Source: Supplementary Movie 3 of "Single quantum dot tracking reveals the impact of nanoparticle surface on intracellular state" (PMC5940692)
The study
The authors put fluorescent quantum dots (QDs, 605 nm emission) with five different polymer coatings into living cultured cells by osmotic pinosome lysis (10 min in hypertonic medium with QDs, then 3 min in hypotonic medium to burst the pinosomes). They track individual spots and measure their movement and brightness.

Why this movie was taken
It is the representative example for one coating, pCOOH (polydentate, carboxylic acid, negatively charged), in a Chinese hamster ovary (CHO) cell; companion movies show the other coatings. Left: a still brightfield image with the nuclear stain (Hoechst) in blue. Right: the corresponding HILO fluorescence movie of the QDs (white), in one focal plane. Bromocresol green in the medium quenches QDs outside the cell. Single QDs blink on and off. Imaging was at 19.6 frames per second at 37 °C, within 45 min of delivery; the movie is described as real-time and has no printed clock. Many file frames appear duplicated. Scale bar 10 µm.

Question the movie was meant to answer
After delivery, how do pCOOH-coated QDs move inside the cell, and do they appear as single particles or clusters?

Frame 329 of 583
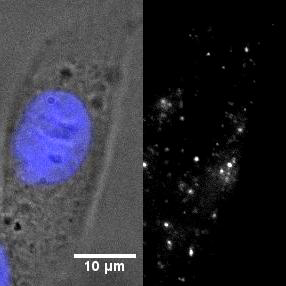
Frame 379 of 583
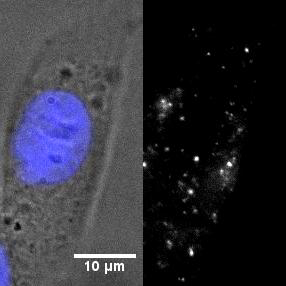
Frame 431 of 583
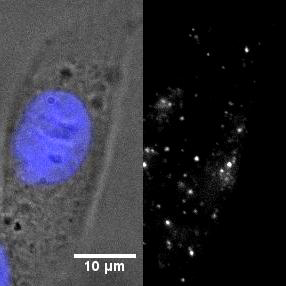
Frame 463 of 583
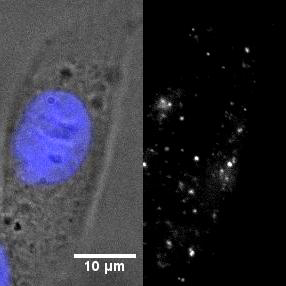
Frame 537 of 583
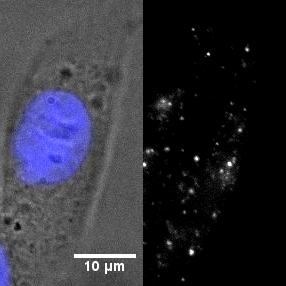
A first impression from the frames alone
The mobile QD seems to hop between two small domains, faster than its slow diffusion allows. Seen: the weak QD keeps mostly to one region nearer the nucleus from about frame 93 to 333. It crosses roughly 1.3 µm by about frames 350-366. From frame 383 to 566 it stays mainly within a region about 0.8 µm across, apart from dim frames where its identity is uncertain. Inference: with the summary's 0.02-0.05 µm²/s, a step of at least 1.3 µm in 1-1.5 s has a probability of about exp(-r²/4Dt), well below 1%, even allowing for many possible time windows. One constant slow diffusion coefficient therefore fits poorly, and the summary's preference for a purely passive particle should be weakened. Possible causes are hopping between cytoskeletal meshes, brief unbinding into a faster state, or a short motor step of a small vesicle. Blinking gaps mean a swap with a second QD is not fully excluded.

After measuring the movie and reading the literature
The quantum dot's hop fits ordinary slow diffusion
One weak quantum dot in one cell really crosses about 1.1 µm in a second, but its measured diffusion is faster than the first reader assumed, so a crossing this large does not require a hop or a motor.

The first reader saw a weak pCOOH quantum dot leave one small domain, cross about 1.3 µm and settle in another, and argued that slow diffusion could not do this. The movement is real, but the argument does not hold. This is one crossing by one spot in one cell, and no cytoskeleton drug was available, so its cause is untested.

I localised the spot in 562 of 583 frames. There are no exact duplicates, and frame residuals hardly correlate between frames. From frame 305 the track is continuous. The dot moves 1.09 µm between frames 337 and 357, about one second, while the average image shifts by less than 0.1 pixel. The two ends are never lit together.

Two domains is too simple. Earlier, the track visits several places, and a dark interval near frames 294-305 leaves identity uncertain. Later the dot roams over about 1 µm, including a 1.12 µm move in 15 frames.

The deciding number is the diffusion coefficient. The first reader took 0.02-0.05 µm²/s. The track gives 0.071, and 0.073 without the crossing. At that rate about two thirds of simulated tracks contain a one-second excursion at least as large. A subdiffusive model fitted without the crossing also allows it (p = 0.19-0.38). Steps are Gaussian and the path is not unusually straight. The test can fail: it flags a planted motor-like hop in 85% of trials.

Some measurements point the other way. The best single change in mobility lies at frame 329 (p = 0.022), and under the late confinement alone a 1.28 µm move in 25 frames is rare (p = 0.019; 20-frame version 0.11). Release from a bound or slower state, followed by passive diffusion, therefore remains possible at about 25%.

The clearer departure from simple diffusion is earlier: the spot is held within 0.055 µm s.d., tighter than any of 1000 simulations, and later again within 0.094. I infer transient trapping.

Of 49 mobile tracks in the five movies (4 in this one), 5 exceed simple diffusion, against 2 or 3 by chance; these links were not checked by eye.

The source paper plots pCOOH tracks covering this range, with one pair of parameters each. Switching of cytoplasmic quantum dots, with slow D of 0.06, is already reported (PMC5364406), and larger viral particles hop between traps (PMC7326962). Little is left as new.

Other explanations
Release from a slower or bound state near frame 329, then passive diffusion in a new area: about 25%. For: change point p = 0.022 and the confined-model result p = 0.019 at 25 frames; amplitude also rises from about 46 to 116, though focus could cause that. Against: a split fixed at 337 gains only 2 x delta logL = 1.6, and few slow frames precede it.
Motor step or directed vesicle move: about 3%. Against: ordinary straightness. Motor involvement was not tested with drugs.
Swap between two QDs during the crossing: about 2%. Against: intermediate positions and 0 frames with both sites lit. A swap at frames 294-305, before the event, remains open.
Drift or duplicated frames: not the cause.

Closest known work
Nearest: PMC5364406 (opened at keyword passages): bare QDs in cells show D_slow = 0.06 and D_fast = 10.1 µm²/s, some switch slow to fast and back, and slow ones are attributed to actin trapping. Same: QDs, slow D near our 0.07, switching. Different: delivery by electroporation, fast imaging, far faster second state. Left as new: only an example with another coating and second-long dwells.
PMC7326962 (opened at keyword passages): viral RNPs of 86 nm hydrodynamic radius sit about 1 s in traps (sigma 0.06 µm) and hop about 0.17 µm. Different: larger particle, shorter dwells, smaller hops.
PMC5940692 (source, opened): one D and alpha per trajectory.
PMC10027447 (search abstract only, not opened): 400-fold spread in diffusion of 40 nm particles in fission yeast.

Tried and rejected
First automatic linking locked onto the bright blinker below and was replaced. A Gaussianity table crashed and was redone. The first population tracker had too high a threshold, with few mobile tracks; it was rerun lower. The early change-point scan used only 60 simulations and the late one was rerun with 500. Scale bars of movies 2 and 4 were read by eye as about 62 px for 10 µm; movies 1 and 5 were assumed equal.

